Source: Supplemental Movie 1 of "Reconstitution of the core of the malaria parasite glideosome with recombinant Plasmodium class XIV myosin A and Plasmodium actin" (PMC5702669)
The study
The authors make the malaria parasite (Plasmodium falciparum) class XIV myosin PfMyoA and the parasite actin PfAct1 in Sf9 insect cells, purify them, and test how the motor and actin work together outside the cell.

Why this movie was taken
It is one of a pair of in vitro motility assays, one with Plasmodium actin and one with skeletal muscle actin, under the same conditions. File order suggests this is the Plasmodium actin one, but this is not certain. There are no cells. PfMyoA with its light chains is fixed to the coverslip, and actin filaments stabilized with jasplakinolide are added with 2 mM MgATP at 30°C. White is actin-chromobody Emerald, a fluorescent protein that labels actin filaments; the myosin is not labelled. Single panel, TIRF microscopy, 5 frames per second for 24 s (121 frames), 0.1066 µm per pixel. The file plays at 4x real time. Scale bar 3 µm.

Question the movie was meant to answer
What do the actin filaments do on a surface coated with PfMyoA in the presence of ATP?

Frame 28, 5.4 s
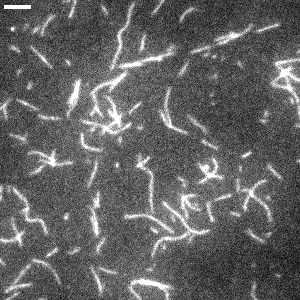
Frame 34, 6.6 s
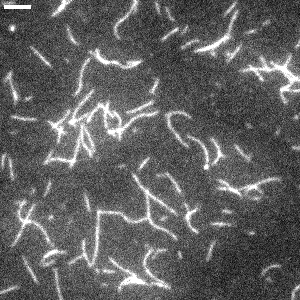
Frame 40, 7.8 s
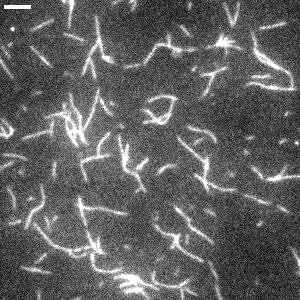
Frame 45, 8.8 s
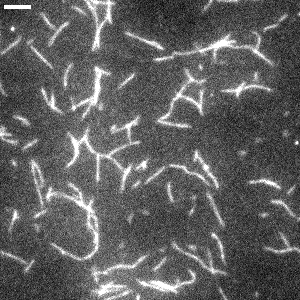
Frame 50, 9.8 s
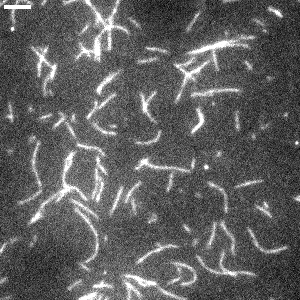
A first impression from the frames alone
Filaments keep returning to one fixed, straight, unmarked line, as if the surface carries a guiding track. Frames: different filaments lie straight along what looks like the same vertical line at 5.4-6.8 s (lower left of centre), 8.8-10.2 s (right limb of the lower-left arch), 11.6-13.6 s (vertical limb and spire above the bottom cluster) and 19.2-24.0 s. By 21.2-24.0 s it holds a broken column of filaments spanning much of the field. One strand slides up it for several µm with almost no sideways departure. Filaments arriving obliquely turn onto it at a corner that stays put at 11.6-12.2 s. The notes treat these as separate arches, wedges and strands, and only the last note mentions a shared track. Randomly oriented gliding on a uniform motor surface should not reuse one line for about 18 s. Inference: a scratch, ridge or film seam, or a strip of denser or aligned PfMyoA, may capture and steer actin. A self-organized lane kept up by repeated alignment on encounter is the more interesting alternative. The line is nearly parallel to the image axis, so an imaging cause needs checking, although an imaging artefact would not turn filaments.

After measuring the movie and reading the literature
Gliding actin follows fixed lines on the coverslip
In this test of a malaria motor protein, actin filaments keep turning onto and sliding along the same few straight, joined lines on the glass, most likely because an unseen fold, crack or scratch in the coating steers them.

On an even carpet of motor, actin filaments should wander. Here many do, but a good part of the traffic uses a few fixed straight routes. The first reader's vertical line is real: it stands out in the time average at x = 96-97 px. The reader missed that it belongs to a network, with another line at upper right and two that leave its foot to form a Y.

Chance does not explain it. The best line is occupied 0.495 of the time, while reshuffled blocks of the same movie reach at most 0.310. All six strongest lines of the first half stay in the top 1% in the second, and four of six the other way; shifted positions give about 0.04. All five fitted segments keep their place to within 1 px, and after local gaps all five refill on the line. An earlier version of these tests came out weaker because my mask had erased most of the lines; the corrected test replaces it. Filaments near the lines are aligned and those 3 um away are not. In three stretches filaments visibly bend onto the line at a corner that stays put, but the automated turning count had only 5 events and settles nothing.

Traffic runs both ways on four of five segments, at about the speed measured elsewhere. The lower-left segment differs: it forms mainly late and 12 of 13 steps run one way.

What the lines are was not tested, because neither surface nor motor was imaged. The glass was nitrocellulose-coated and methylcellulose held filaments down. A straight joined network looks like creases, cracks or scratches in a film; that is inference. No narrow static mark survived removal of filament glow. Etched trenches are known to turn single gliding filaments. A strip of extra motor is possible.

Self-organisation is the exciting alternative. For it, the share of signal on the lines doubles in 24 s. Against it, filaments are sparse, at least 0.08 objects per um2 against 5 needed in a dense assay, and the lines stay fixed through local gaps.

The paired skeletal-actin movie, another field, has one weaker diagonal line that also carries repeated passes. Reused lines are therefore not peculiar to one actin in these two fields, which fits a surface cause. The paper reports speeds and does not mention the lines. The observation is confirmed; its likely meaning is ordinary. Sharp corners and bundles on these lines should not be read as properties of Plasmodium actin.

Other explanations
1. Strip of denser or aligned PfMyoA without relief: about 10%. For: would hold and align filaments; aligned motors could give the one-way lower-left line. Against: 4 of 5 segments carry traffic both ways. Not tested: motor is unlabelled. A crease could produce both.
2. Self-organised lane kept up by filament contacts: about 4%. For: on-line share of signal rises from 10% to 21% in 24 s, off-line occupancy 0.108 to 0.091. Against: about 0.08 connected objects per um2 (clusters count once, so a lower bound) against 5 filaments per um2 for ordering in a dense HMM assay; position fixed to 1 px, and refilling after gaps on 5 of 5 segments. Gaps were local: neighbouring stretches still held filaments.
3. Imaging or display cause: about 1%. Against: several angles, filaments bend, fixed spots stay put, no repeated frames.
4. Chance reuse: below 1%.

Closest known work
PMC11129142 (opened at passages), nearest: gliding F-actin meets etched 200 nm trenches and reorients along them, attributed to a bending barrier. Same: a fixed surface feature steering gliding actin. Differs: deliberate trenches and mainly dense bands, against accidental lines and sparse filaments on PfMyoA. At higher ATP its flocks ignored the trenches; here guiding is seen at 2 mM ATP, though for sparse filaments. What is left as new: only the motor and actin, and the accidental origin.
PMC9920894 (opened): engineered channels guide actin on myosin II by relief and chemistry.
PMC5489493 (opened at passages): self-organised clusters at far higher density; moving, not fixed.
PMC4506582 (abstract opening only): coronin organises parasite actin arrays; none was added here.
Older PMMA-track guiding is recalled from memory; the search did not return it.

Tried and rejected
- Held-out test and refill test with the wide mask: 2 of 6 and 1 of 6 lines persisted, and refill was centred on only three of five lines. The mask had removed the lines themselves; redone in a check. My first report's claim that the second movie had no lasting line came from this error.
- Pixel-based refill without alignment: no centring over 55 gaps.
- Automated turning: 5 line crossings against 58 control, inconclusive.
- Static background after removing filament glow: no narrow line.
- Split-half map correlation, 0.22 and 0.29: inflated by puncta in the second movie, not used.
- Kymograph slope speeds: biased low by wide traces, not used.
- Early peak positions in short windows were off by 6 px (upper vertical) and 4 px (lower left).
- Searches for scratches, nitrocellulose texture and trail memory found nothing closer.

